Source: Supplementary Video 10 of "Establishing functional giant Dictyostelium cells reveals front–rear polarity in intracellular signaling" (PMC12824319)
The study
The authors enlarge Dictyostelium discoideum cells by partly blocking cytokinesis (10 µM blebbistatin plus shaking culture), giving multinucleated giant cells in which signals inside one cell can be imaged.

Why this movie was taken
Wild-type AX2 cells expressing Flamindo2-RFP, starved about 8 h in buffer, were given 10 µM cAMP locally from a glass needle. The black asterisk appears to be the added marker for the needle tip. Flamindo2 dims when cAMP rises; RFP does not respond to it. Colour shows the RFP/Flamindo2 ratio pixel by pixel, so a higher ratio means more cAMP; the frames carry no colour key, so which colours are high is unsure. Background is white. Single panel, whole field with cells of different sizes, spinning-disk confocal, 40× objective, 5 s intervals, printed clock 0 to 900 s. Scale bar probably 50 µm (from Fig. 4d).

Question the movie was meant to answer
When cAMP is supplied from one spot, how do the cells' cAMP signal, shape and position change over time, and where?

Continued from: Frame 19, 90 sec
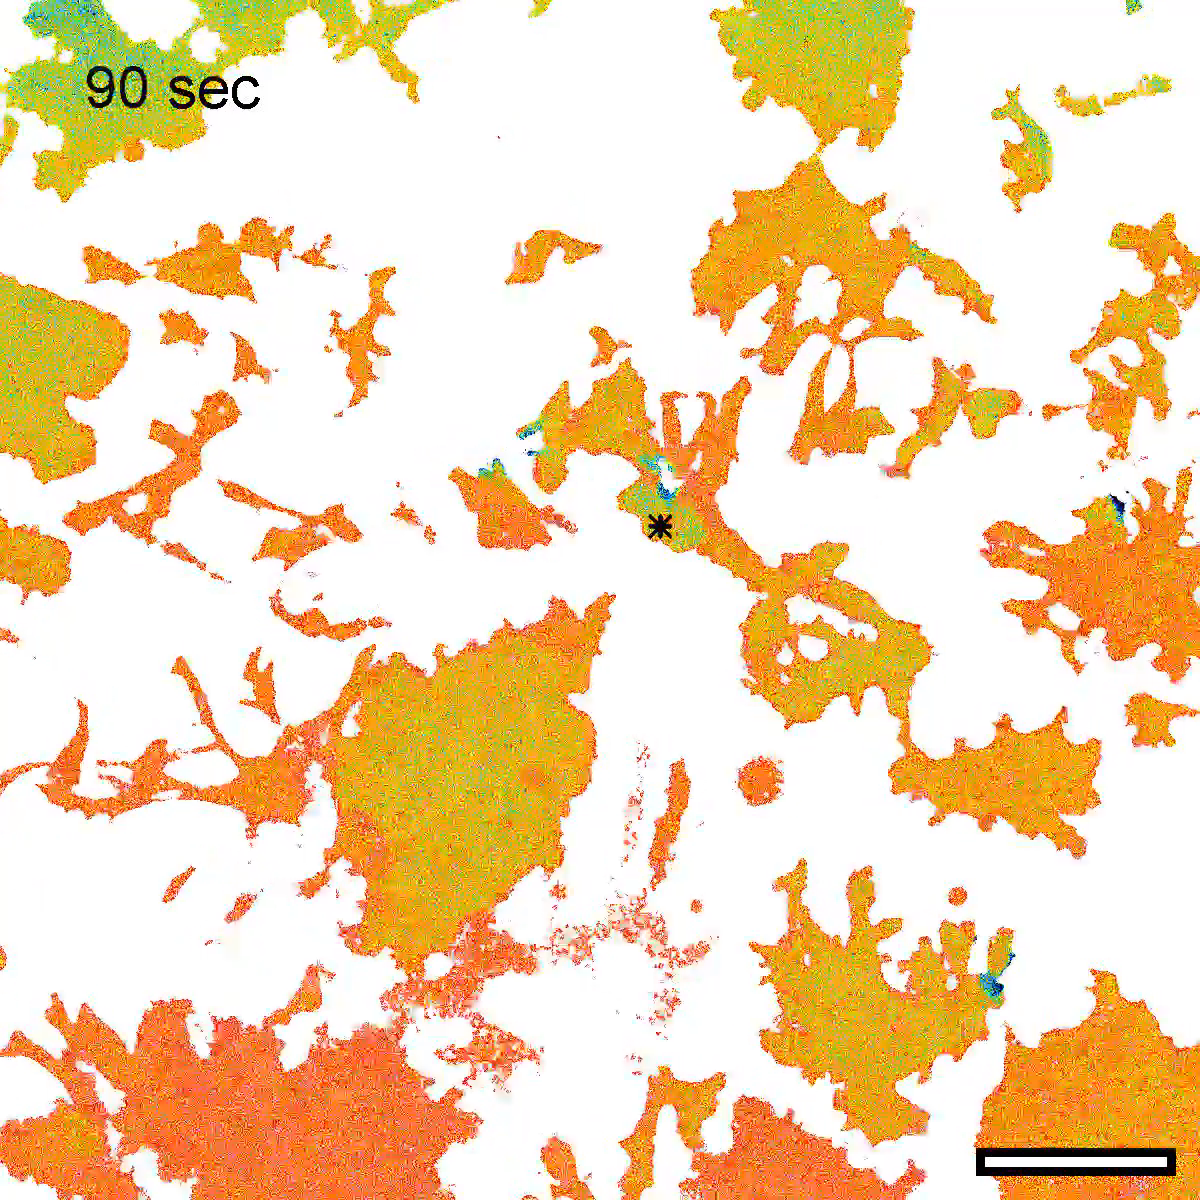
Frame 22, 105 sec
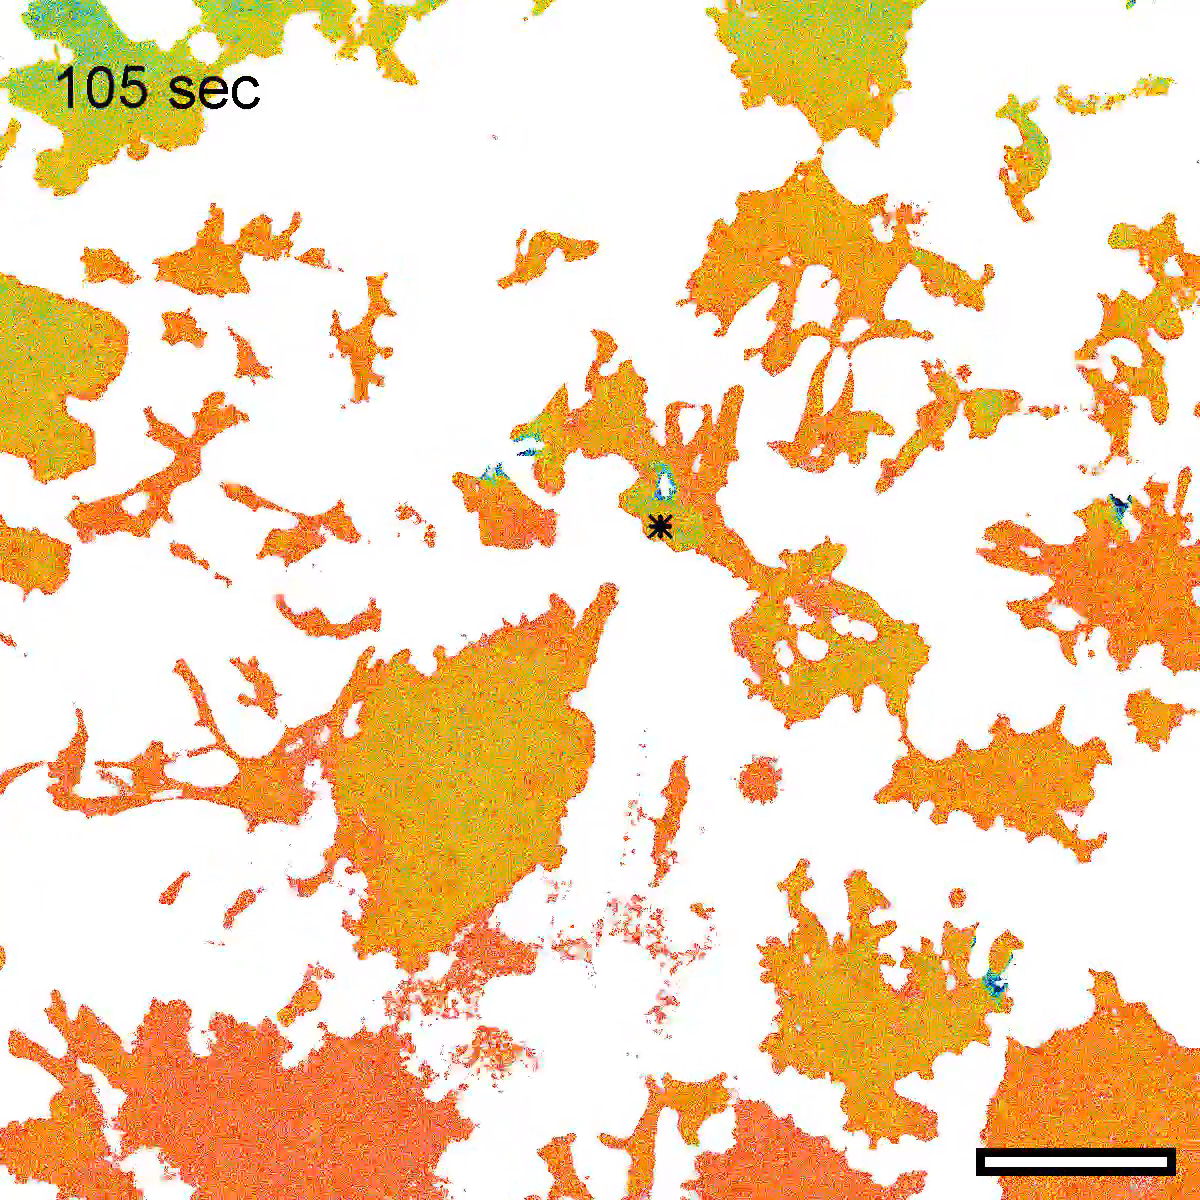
The needle cell still shows no cell-wide cAMP pulse. Its tip patch fades slightly toward the stalk's RFP/Flamindo2 ratio. The gap beside it becomes an enclosed hole between lobes, and the most extreme ratios line the hole's rim. They follow the changing edge, which favours thin or overlapping cytoplasm over local cAMP synthesis. The giant cell drifts slightly and evenly with several neighbours, and no front starts nearer the needle. A small shared drift without delay fits bleaching or focus at least as well as cAMP relay, which by 105 s is still not evident.

Protrusion is clearer. The arm at the giant cell's needle-facing corner, possibly the slender cell's tip, lengthens steadily by about 3 µm toward the source, a normal speed for actin-driven pseudopods. The cell on the other side of the needle loses its thin needleward extension, while the edge behind it fills in and advances slightly. cAR1-guided movement could explain both, but large bodies remain in place and thin arms elsewhere still change in many directions.

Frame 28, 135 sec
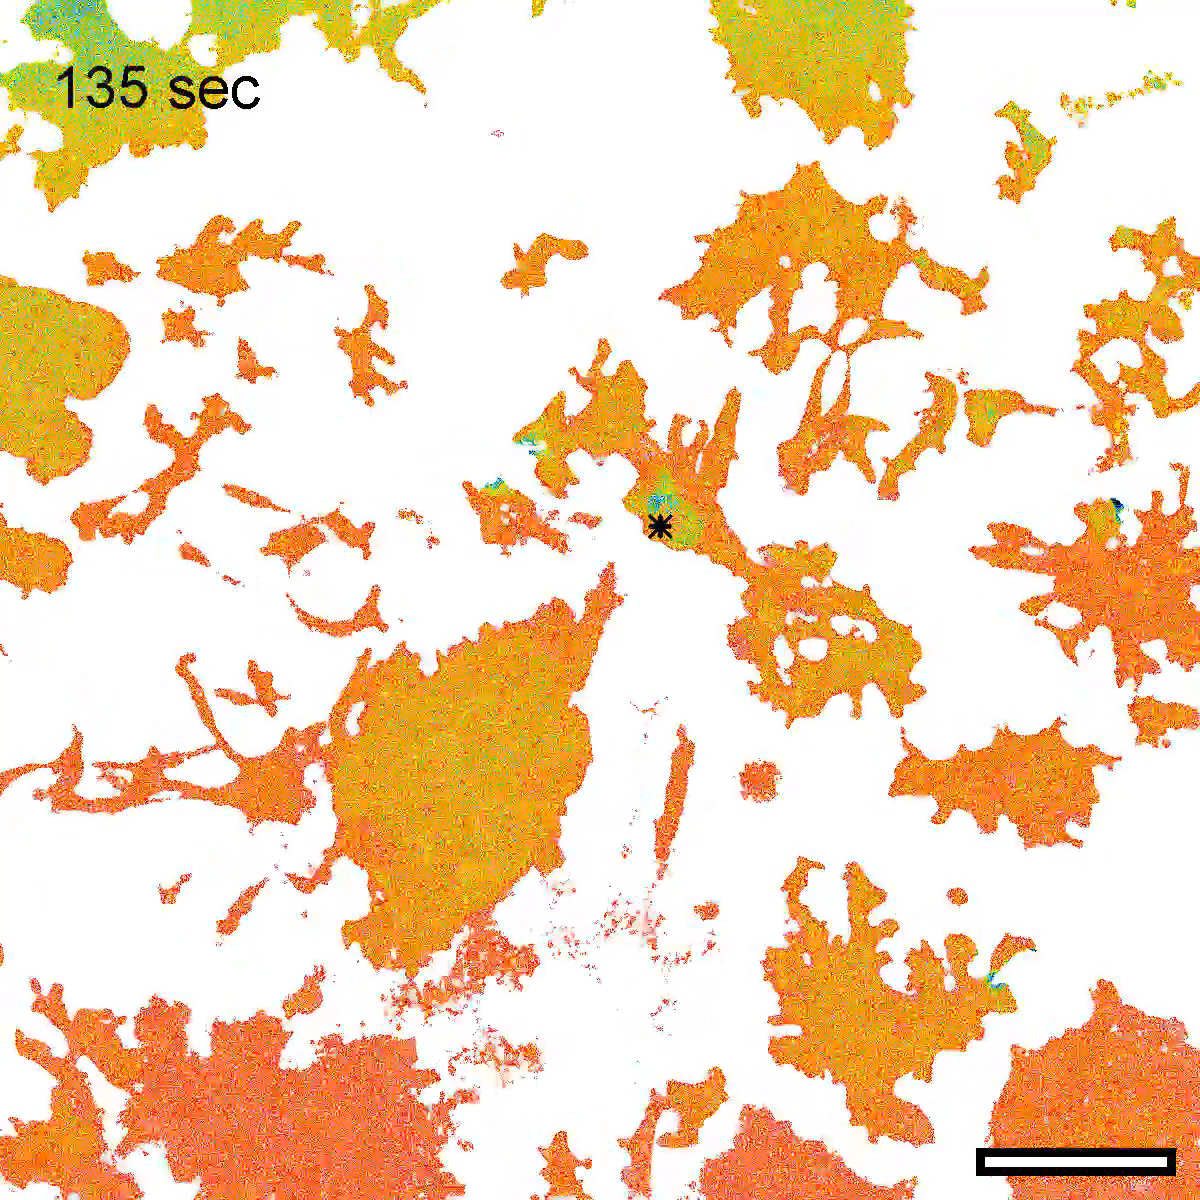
The system near the needle is reshaping its protrusions rather than firing a cAMP pulse. The arm at the giant cell's needle-facing corner pauses, then extends about 5 µm toward the source, mostly after 120 s, while the giant cell body stays put. Stop-and-go advance is typical of actin-driven pseudopods, and cAR1 could be biasing this one, though one arm does not prove chemotaxis. Across the needle, the small cell's near side becomes thin and perforated, and a dim fragment appears toward the source, probably a thin lobe only partly in focus.

At the tip, cytoplasm closes the hole step by step, yet the shifted RFP/Flamindo2 ratio persists where it fills. That weakens a purely edge-based explanation and leaves overlap or needle contact, since the shift is opposite to a pulse. The stalk does not follow. The giant cell drifts evenly with every other large cell in the field, near and far, which points to bleaching or focus, and no front comes from the needle side. A small cell and the distant giant cell, both more than 150 µm away, begin to shift beyond that drift, so a signal may be starting far from the needle. Elsewhere, two narrow bridges between cells separate or leave focus.

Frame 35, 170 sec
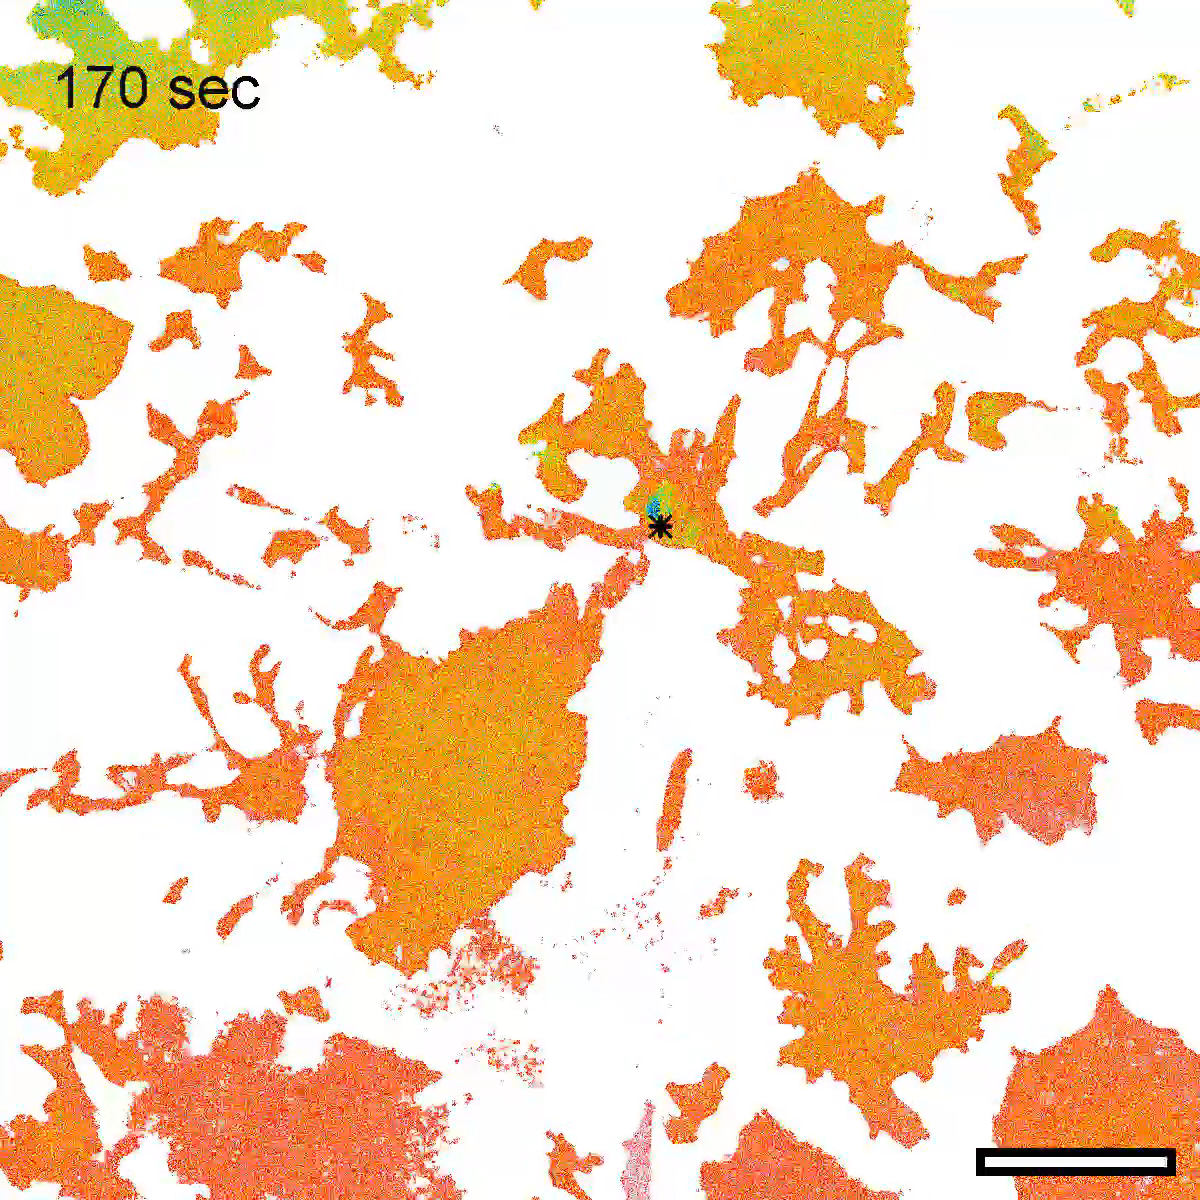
Two protrusions now converge on the needle, the best evidence so far that cells sense the source and move toward it. The arm at the giant cell's needle-facing corner broadens at its tip, then advances about 10 µm, reaching the needle cell's edge by 165 to 170 s, while the shoulder behind it fills in. The authors' own outline of the giant cell stops at its corner, so this arm is probably a separate small cell. The small cell across the needle builds a continuous process to the tip from about 150 s, incorporating the dim fragment seen earlier, which was therefore probably its own lobe partly out of focus. Arrival from different sides at a similar time favours cAR1-biased actin assembly over random extension, although contact guidance remains possible.

Meanwhile a cAMP pulse fires far from the source. A small cell about 165 µm from the needle shifts its RFP/Flamindo2 ratio strongly from about 130 s, and the distant giant cell beyond it more modestly. From about 145 s a cell about 105 µm away shifts too, first along its side facing away from the needle. This order suggests a wave arriving from outside the field. The needle cell's patch contracts to a smaller, more extreme spot, opposite in direction to a pulse, and its stalk and the central giant cell show no pulse, so protrusion near the needle does not wait for one.

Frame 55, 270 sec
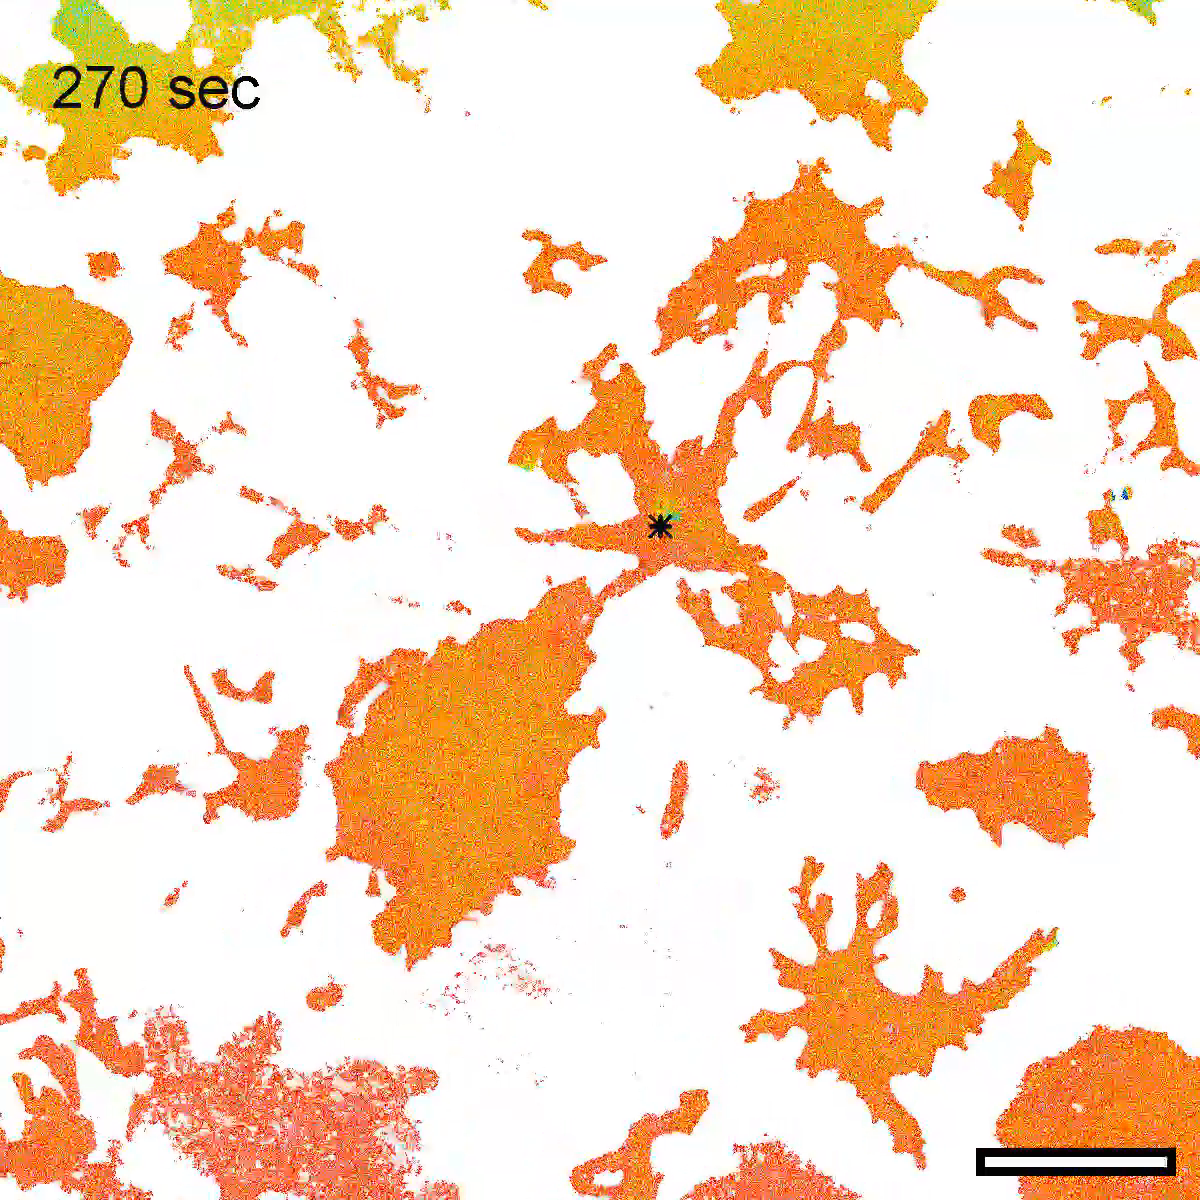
The distant cAMP pulse runs its course while recruitment toward the needle goes on separately. The cell about 105 µm away recovers its RFP/Flamindo2 ratio by about 215 s and the distant giant cell by about 240 s. At the field edge, a small cell touching the first responder shifts in turn by about 190 s, and both recover by about 250 s. A rise, passage to a neighbour and recovery within about 100 s fit cAR1-driven relay ended by adaptation and cAMP breakdown. The central giant cell shows no such pulse, only the even drift shared across the field.

Near the source, movement now includes a whole cell. The small cell across the needle thickens the process touching the tip while its far end retracts about 10 µm, as expected when actin drives the front and myosin II pulls in the rear. The lobed cell above rebuilds a continuous arm to the needle cell by 255 to 270 s, and a new lobe grows roughly needleward beside the stalk. The strand at the giant cell's corner, probably a separate small cell, thins, and the giant body stays put. This strengthens the case for cAR1-guided chemotaxis, although a distant branched cell extends an arm away. The tip's patch fades to a few spots without spreading, probably through lost overlap.

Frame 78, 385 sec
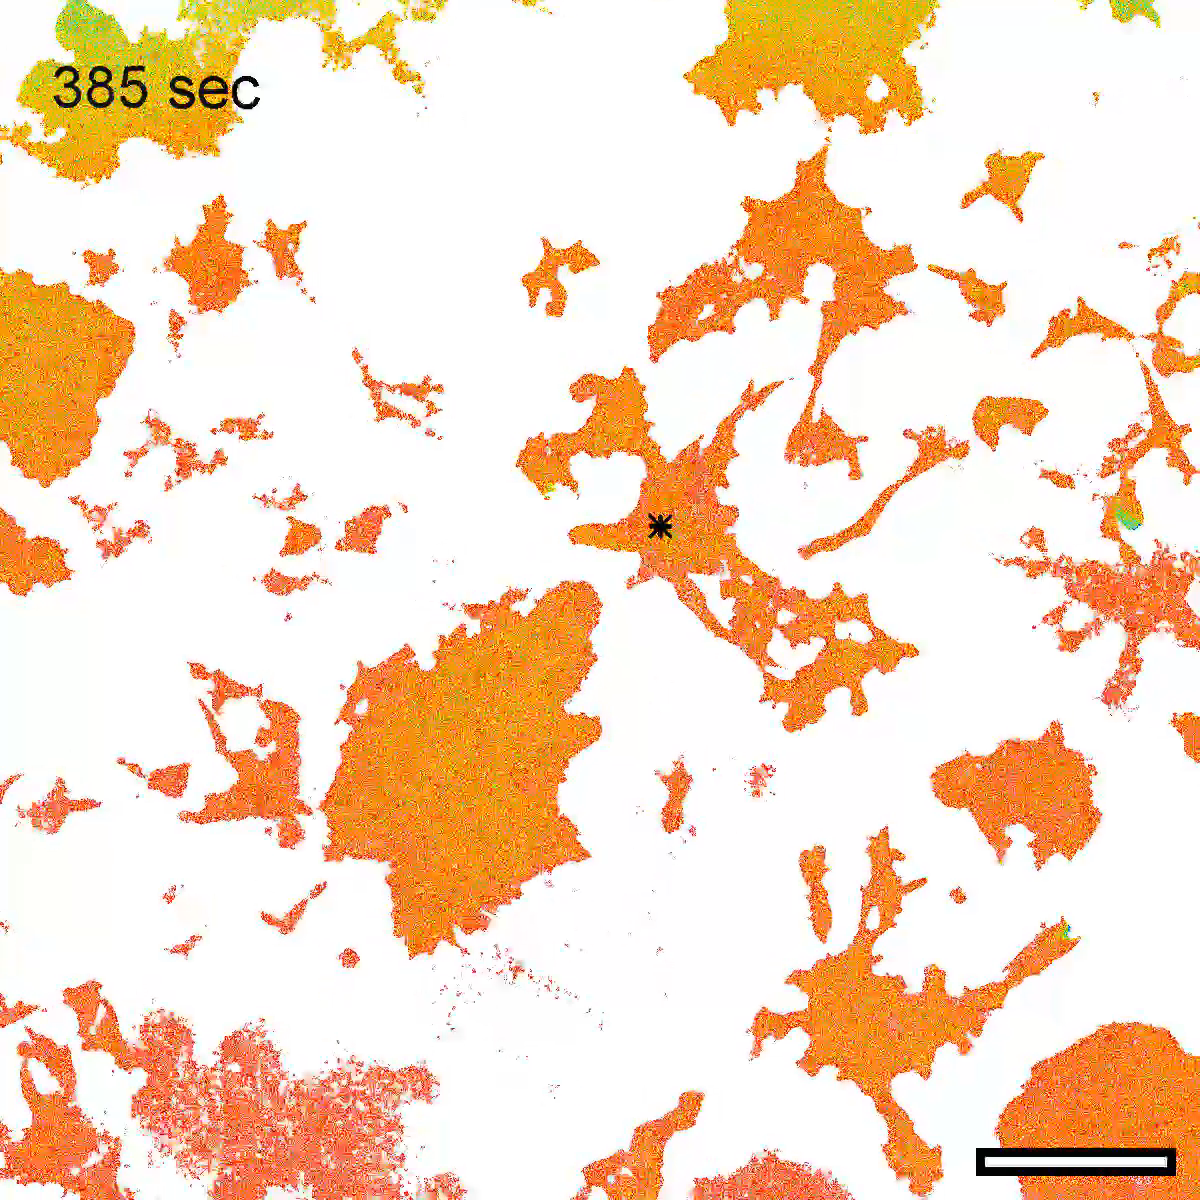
Small cells keep reaching toward the source, while the giant cell is left without a foothold there. The nearest slender cell beyond the needle pushes its tip about 16 µm closer, roughly 8 µm/min, a normal amoeboid speed. Its rear barely follows, so so far it is stretching rather than migrating as a whole. The process on the opposite side of the tip shortens by about 13 µm toward it, and the netlike neighbour brings an arm into contact, fitting cAR1-biased actin protrusion and myosin II-driven retraction.

These contacts are not all stable. The lobed cell's arm separates by about 310 s, and the strand at the giant cell's corner is drawn into the needle cell and gone by about 330 s. The corner rounds up, leaving a gap while the body stays put, which weakens the case that the giant cell is being recruited.

The tip's RFP/Flamindo2 spot disappears, probably through lost overlap, and no pulse crosses the field in this interval. An extreme patch grows, then moderates, in one small cell about 118 µm away without spreading, so overlap or local injury is likelier than relay.

